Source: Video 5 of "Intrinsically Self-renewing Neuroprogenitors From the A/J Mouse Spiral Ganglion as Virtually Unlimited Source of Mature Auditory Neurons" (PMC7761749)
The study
The authors grow progenitor cells from the spiral ganglion (the auditory nerve cells of the inner ear) as floating spheres, differentiate them by withdrawing growth factors, and compare cells from A/J mice (called phoenix), human fetuses and mouse ganglion explants.

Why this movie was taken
It is one of a set testing calcium responses to glutamate, ATP or kainate (100 µM each) in the three preparations. This one should be human fetal sphere-derived cells, differentiated for 7 days, given glutamate. Cells are loaded with the calcium dye FLUO-8 (fluorescence rises with cytosolic calcium). It appears in false colour over a grey image; the figure legend uses magenta for calcium mobilization, but no colour scale is given. The cultures may contain glia as well as neurons. Methods state one picture per second for 3 min, but the file has 310 frames, so frame timing is uncertain. The time of addition is not stated, and no scale bar is visible.

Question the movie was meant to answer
Does cytosolic calcium change in these cells when glutamate is added, and if so in which cells and when?

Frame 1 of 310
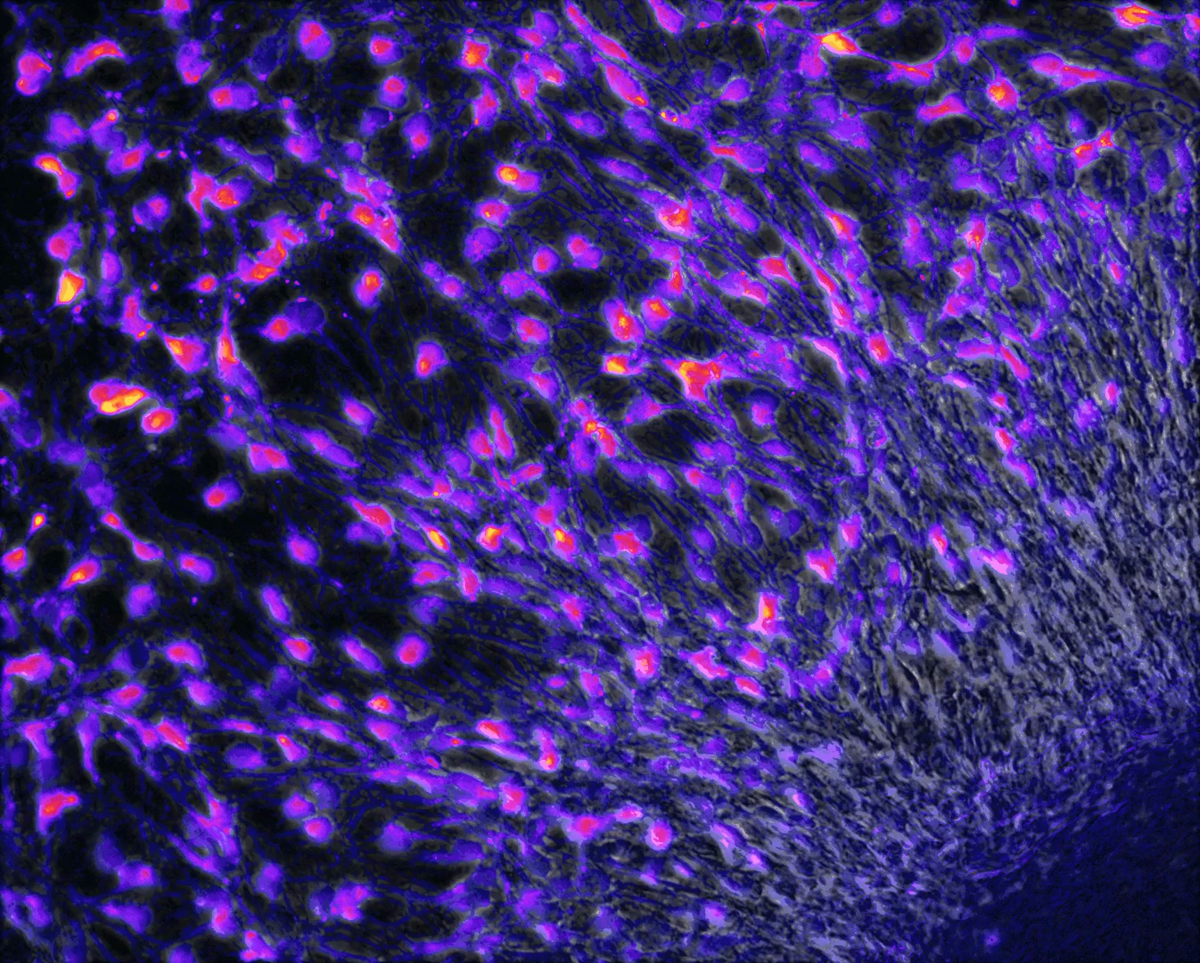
These appear to be differentiating human spiral ganglion progenitors that have spread out from a dense aggregate, probably the attached sphere. Tightly aligned processes and elongated cells fan out from its edge, and farther away compact, rounded or spindle-shaped cell bodies sit along looser bundles of fibres. The bipolar shapes would suit young auditory neurons, but glia and undifferentiated progenitors can look similar, so shape alone does not identify them.

In the mature cochlea, hair cells release glutamate onto these neurons, mainly opening AMPA-type receptors. The resulting depolarization lets calcium in through voltage-gated channels; NMDA or calcium-permeable AMPA receptors can add to it, and metabotropic receptors can release stored calcium, in glia too. The experiment asks whether seven days of differentiation has given these cells any such working pathway.

FLUO-8 already reports uneven signal: a scattered minority of cell bodies is strong, many are moderate, and the fine processes and aggregate are weak. This is probably the resting state, though the time of glutamate addition is unknown. Because the dye is not ratiometric, strong cells may simply be thicker, better loaded or stressed, with leaked-in calcium. Only a change within the same cell will count as a response.

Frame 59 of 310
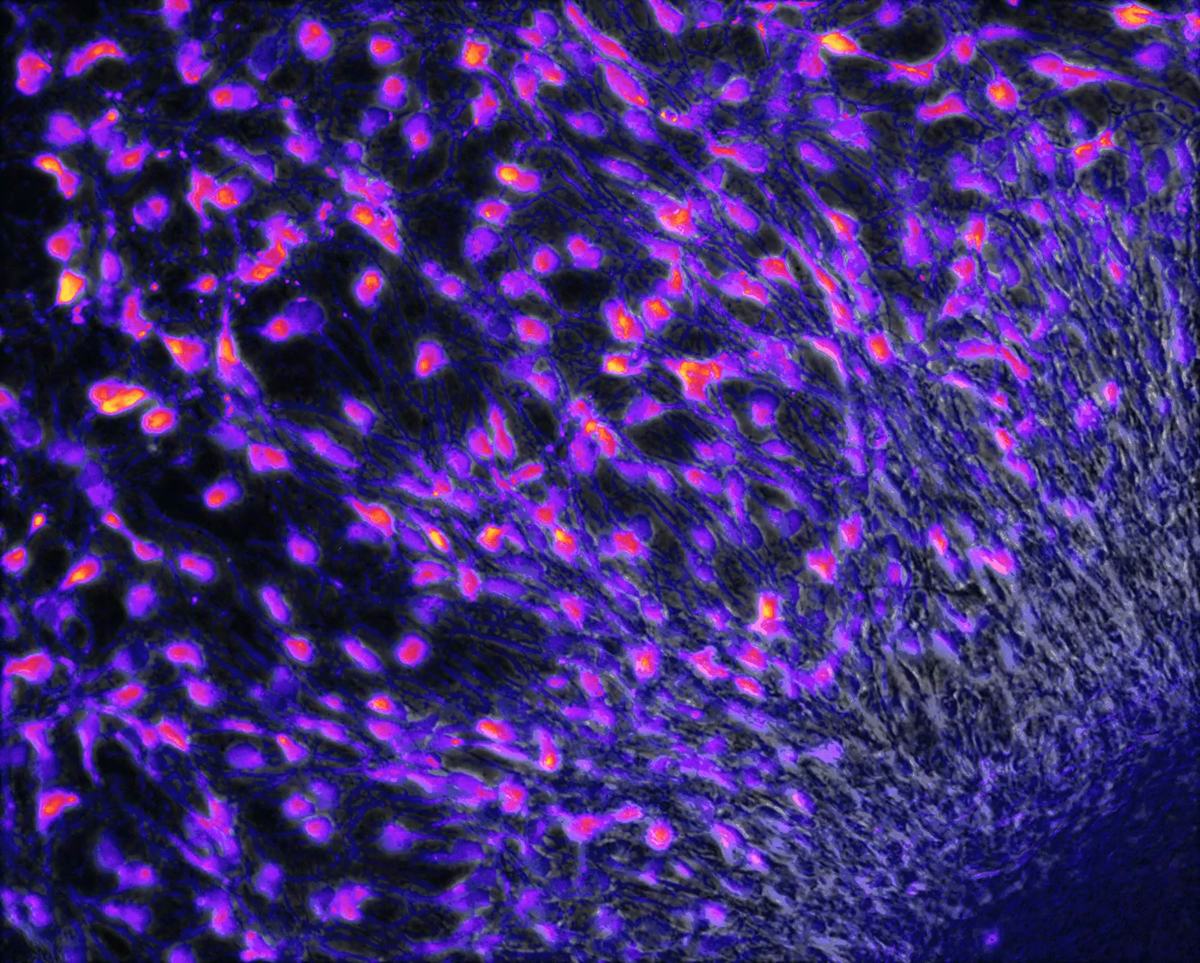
The cells are already gaining calcium signal, slowly and without a sudden start. Since the first frame about two thirds of the cell bodies have become measurably stronger, none has clearly weakened, and the typical gain is only about 8% on the display scale, easy to miss by eye. Cells at the fringe of the aggregate lead, with roughly twice the gain of cells far out among the loose fibres. Cell bodies and processes keep their shapes and positions, so there is no acute swelling or retraction, and focus drift is an unlikely cause.

A slow rise shared by most cells does not look like the spontaneous transients of developing neurons, which come and go within single cells. It could be an early glutamate response if the drug was present from the start or soon after, perhaps through gradual entry or release from stores. Continuing activation of the dye or an effect of the light could also contribute. No flat baseline precedes the rise, so this movie alone does not time the addition.

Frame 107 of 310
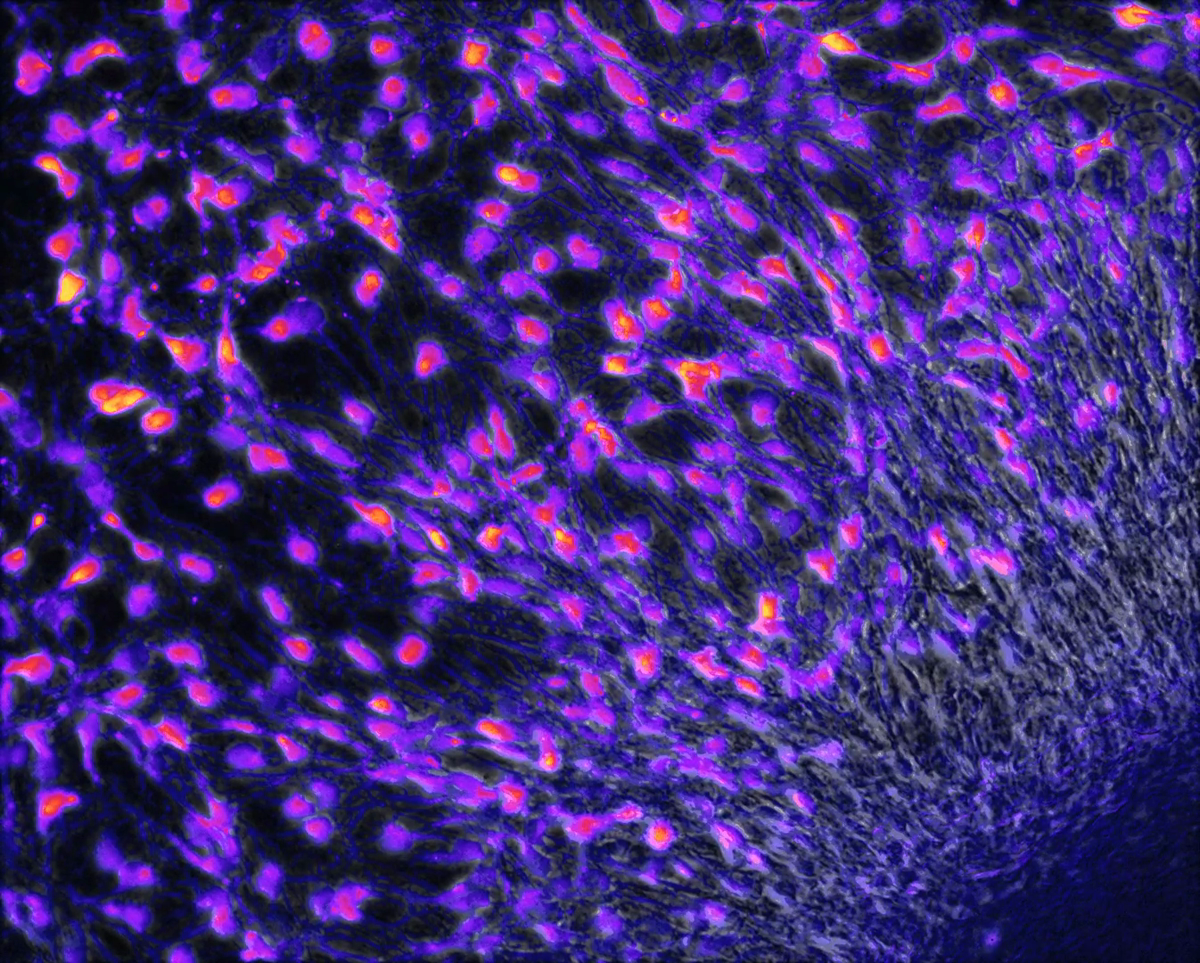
The cells keep gaining calcium signal at about the same slow pace, and most of them take part by a third of the way through the movie. The typical cell body is now about 14% above its starting FLUO-8 level, and more than four in five show a clear gain. Strong and moderate cells gain similar amounts, so this is not only the brightest cells growing brighter. A round cell at the fibre-rich fringe of the aggregate stands out, at more than 40% above its start.

Fringe cells remain ahead of those in the outer loose fibres. A brighter lamp would scale all cells together, so this order suggests a cause that differs between cells or reaches them at different times. Glutamate spreading from one side could do so; so could differences in receptors, maturity or calcium clearance. Entry or release now appears to exceed what pumps and exchangers remove. Without the time of addition, a slow response and a slow change in the dye cannot be fully separated.

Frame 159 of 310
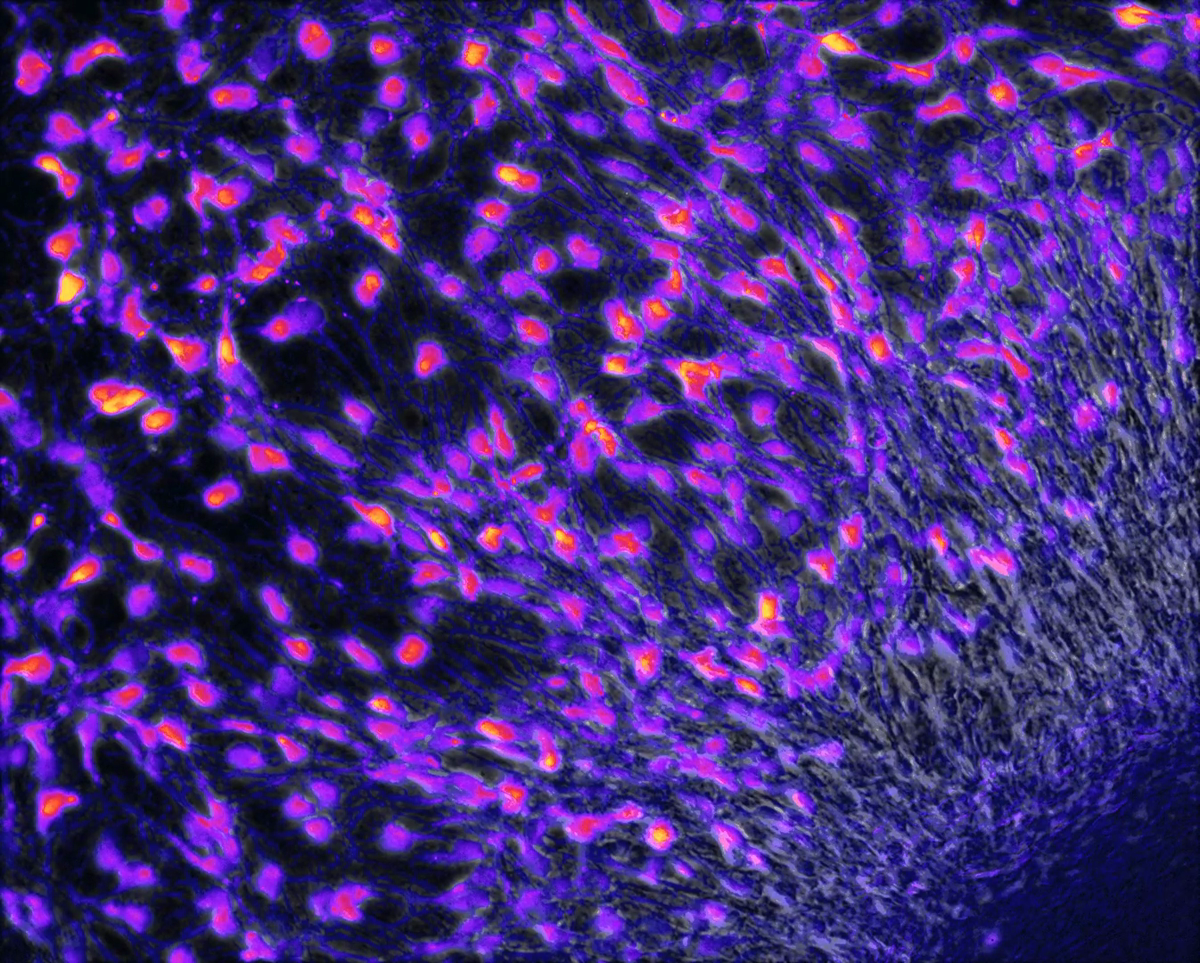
The cells go on accumulating calcium signal, and this is the fastest stretch so far, though only slightly. Halfway through the movie the typical cell body is about 22% above its starting level, and more than nine in ten have risen. The round cell at the fibre-rich fringe of the aggregate is now more than 60% above its start, far beyond its flicker, and its neighbours are clearly stronger too.

The rise is still a gradual climb with no single jump shared by the population. In mouse-derived auditory neurons from related work, 100 µM glutamate produced a clear FLUO-8 rise within about a second (PMC9367963), so fast depolarization followed by opening of voltage-gated channels would be expected to look more abrupt than this. A slow climb would fit weak steady entry, gradual release through metabotropic receptors, or glutamate arriving slowly by diffusion. Those are guesses, because the movie reports only the calcium signal.

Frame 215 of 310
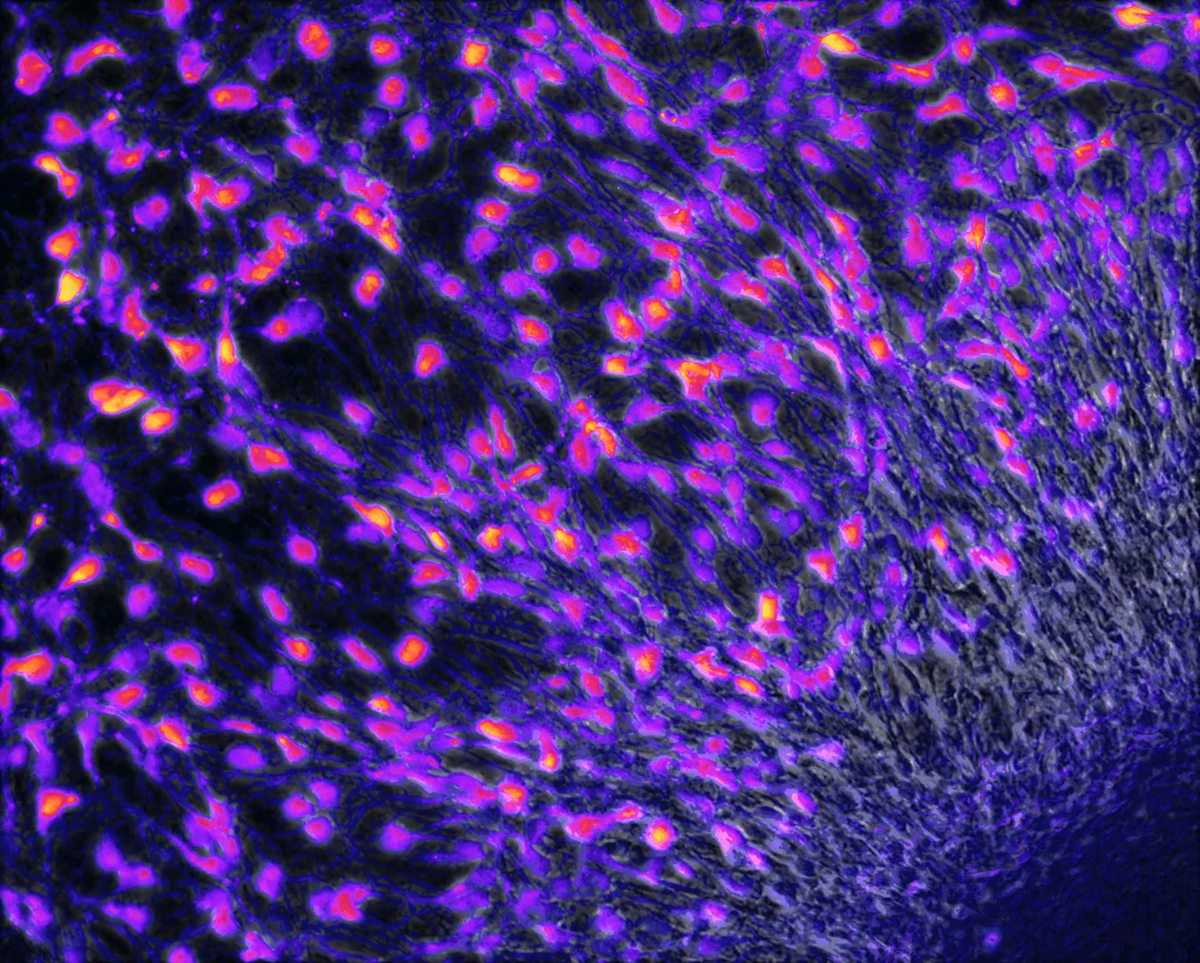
The cells near the aggregate are now levelling off while those farther out still climb. By more than two thirds of the way through the movie the typical cell body is about 30% above its starting FLUO-8 level. Fringe cells have gained nearly half of their starting signal, but most of that came before this interval, and their rise is slowing. Cells far out among the loose fibres started later and are still rising at an almost constant pace. Cell bodies keep their outlines, so no swelling suggests a large ion load.

This offset matters because uniform dye activation or a brightening lamp should move all cells along the same course. Fringe cells probably met the cause earlier, or reach a new balance between calcium entry and removal sooner. Glutamate arriving first on the aggregate's side could explain it, as could a difference in cell type or maturity near the sphere. A lasting rise without swelling would fit modest, sustained calcium entry or release.

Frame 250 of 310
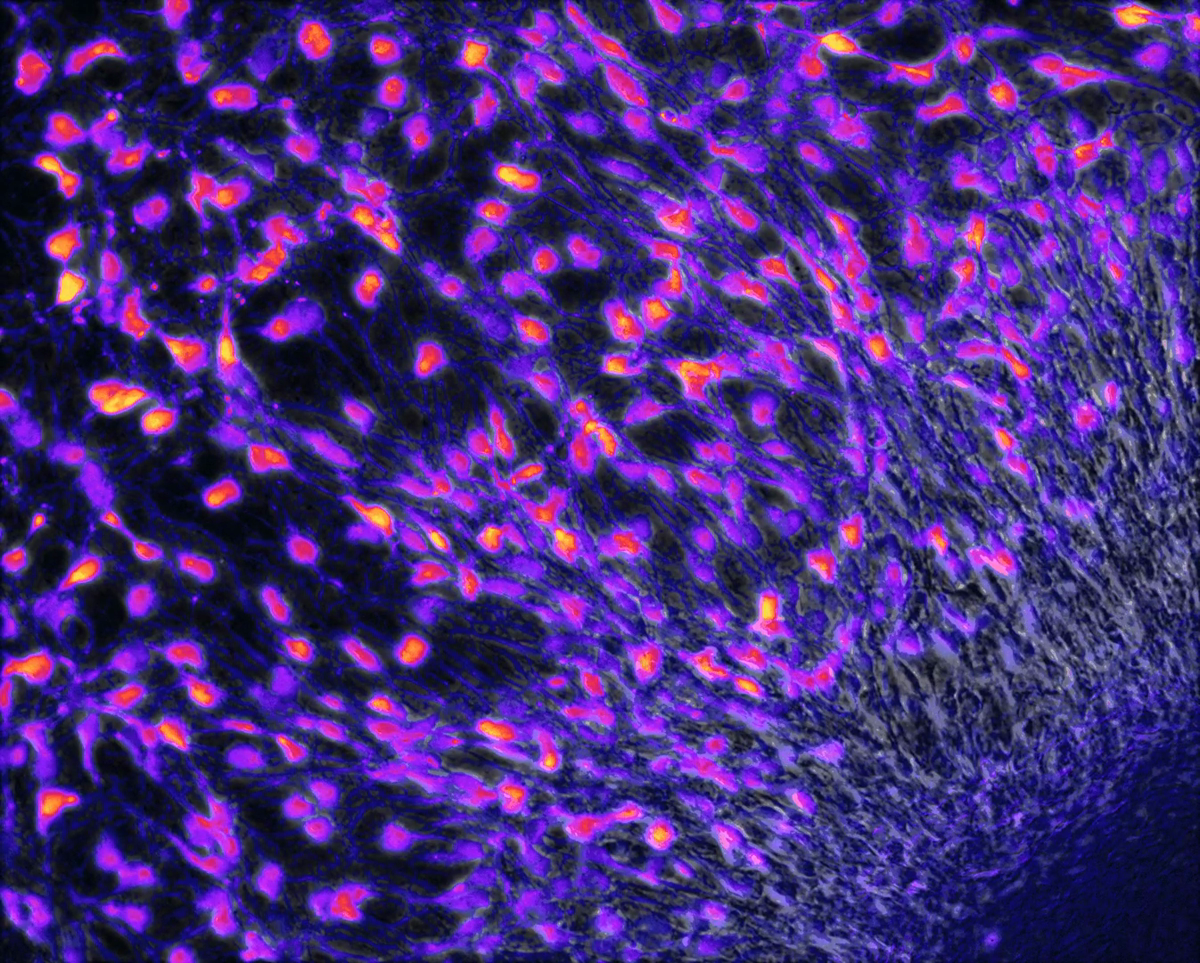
The calcium rise is slowing, four-fifths of the way through the movie, and the slowing is not the same everywhere. Cell bodies at the fringe of the aggregate are nearly flat over this stretch, while more than half of the cells far out among the loose fibres still gain signal. The typical cell is now about one third above its starting FLUO-8 level.

Fringe cells that stay high without climbing have probably reached a new steady level, where pumps and exchangers match the entry or release. No cell-to-cell wave, repeated oscillation or synchronous spike appears, patterns that glial metabotropic signalling often produces in other cultures. The response, if glutamate caused it, is therefore a slow shift in level. Neurons, glia and progenitors could all share such a shift, and their shapes do not say which of them takes part.

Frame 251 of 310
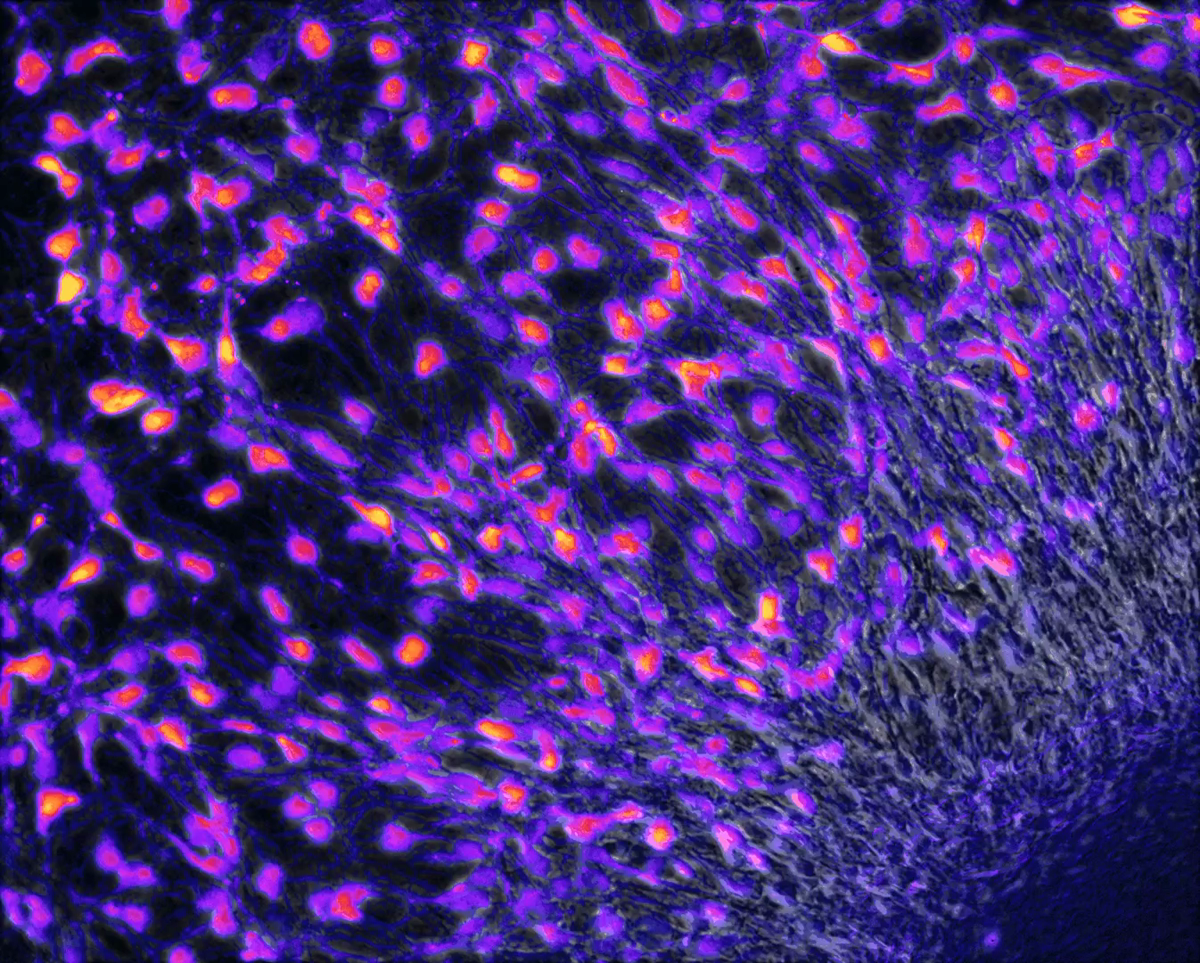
The cells do not visibly change their calcium across this single frame step, probably about a second or less. Strong FLUO-8 cell bodies at the fibre-rich edge of the aggregate and their moderate neighbours match one by one, so no abrupt, synchronous glutamate response begins here. The aligned processes look crisper because the whole picture is refreshed at this step, which is not evidence of calcium entry into neurites.

So short a step can exclude only a sudden jump. It neither adds to nor argues against the slow rise already under way, which moves cells by about one per cent from one new picture to the next.

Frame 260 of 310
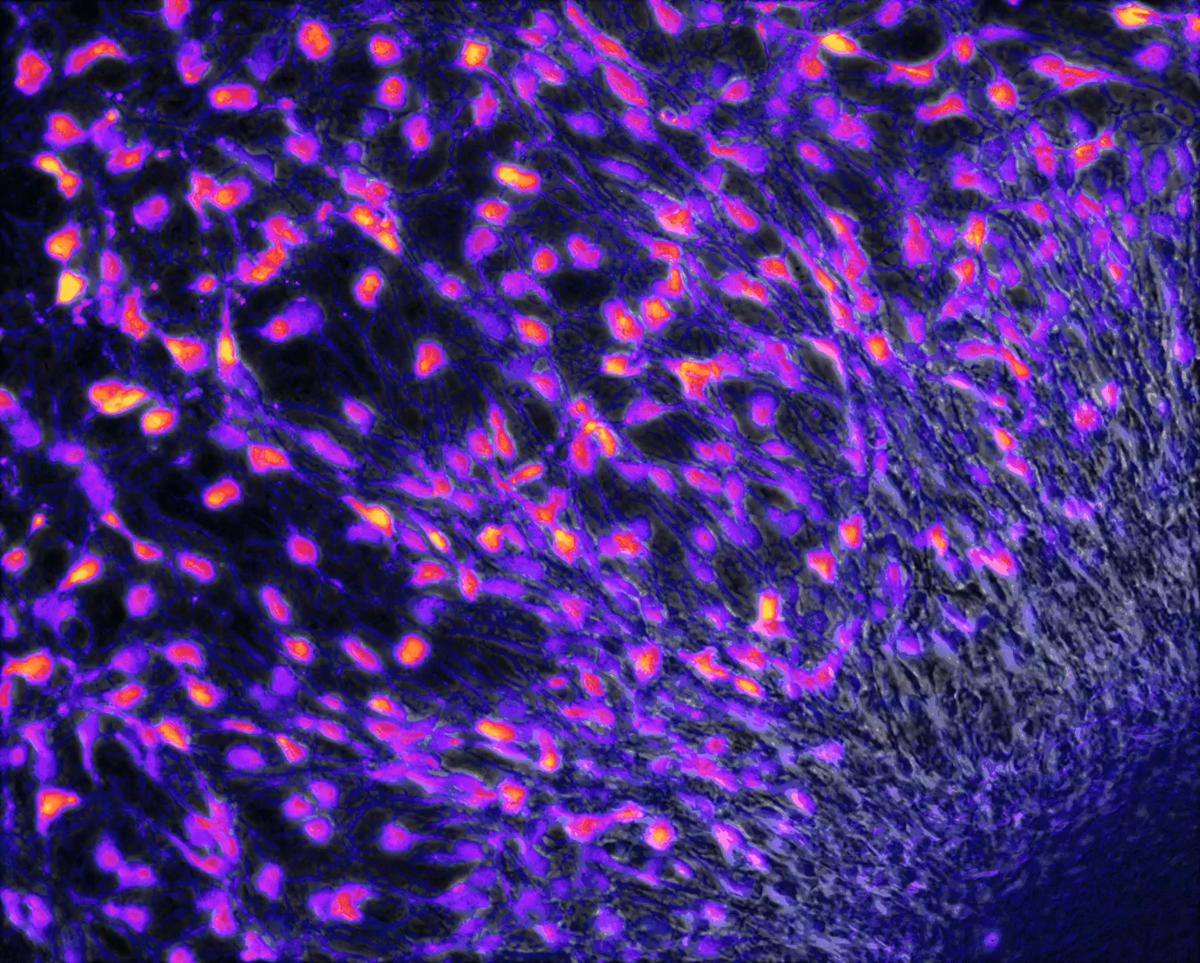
The cells show no further calcium change over these nine frames, but the interval can say almost nothing about their physiology. The recording appears to bring a new picture only about every ten frames, and the frames in between largely repeat the previous one. The raised FLUO-8 cell bodies at the fringe of the aggregate and their neighbours therefore match because they are very nearly the same picture.

This is not a test of whether glutamate triggers entry or release within seconds. What stands is the level the cells have reached, about one third above their start, still raised with no general recovery.

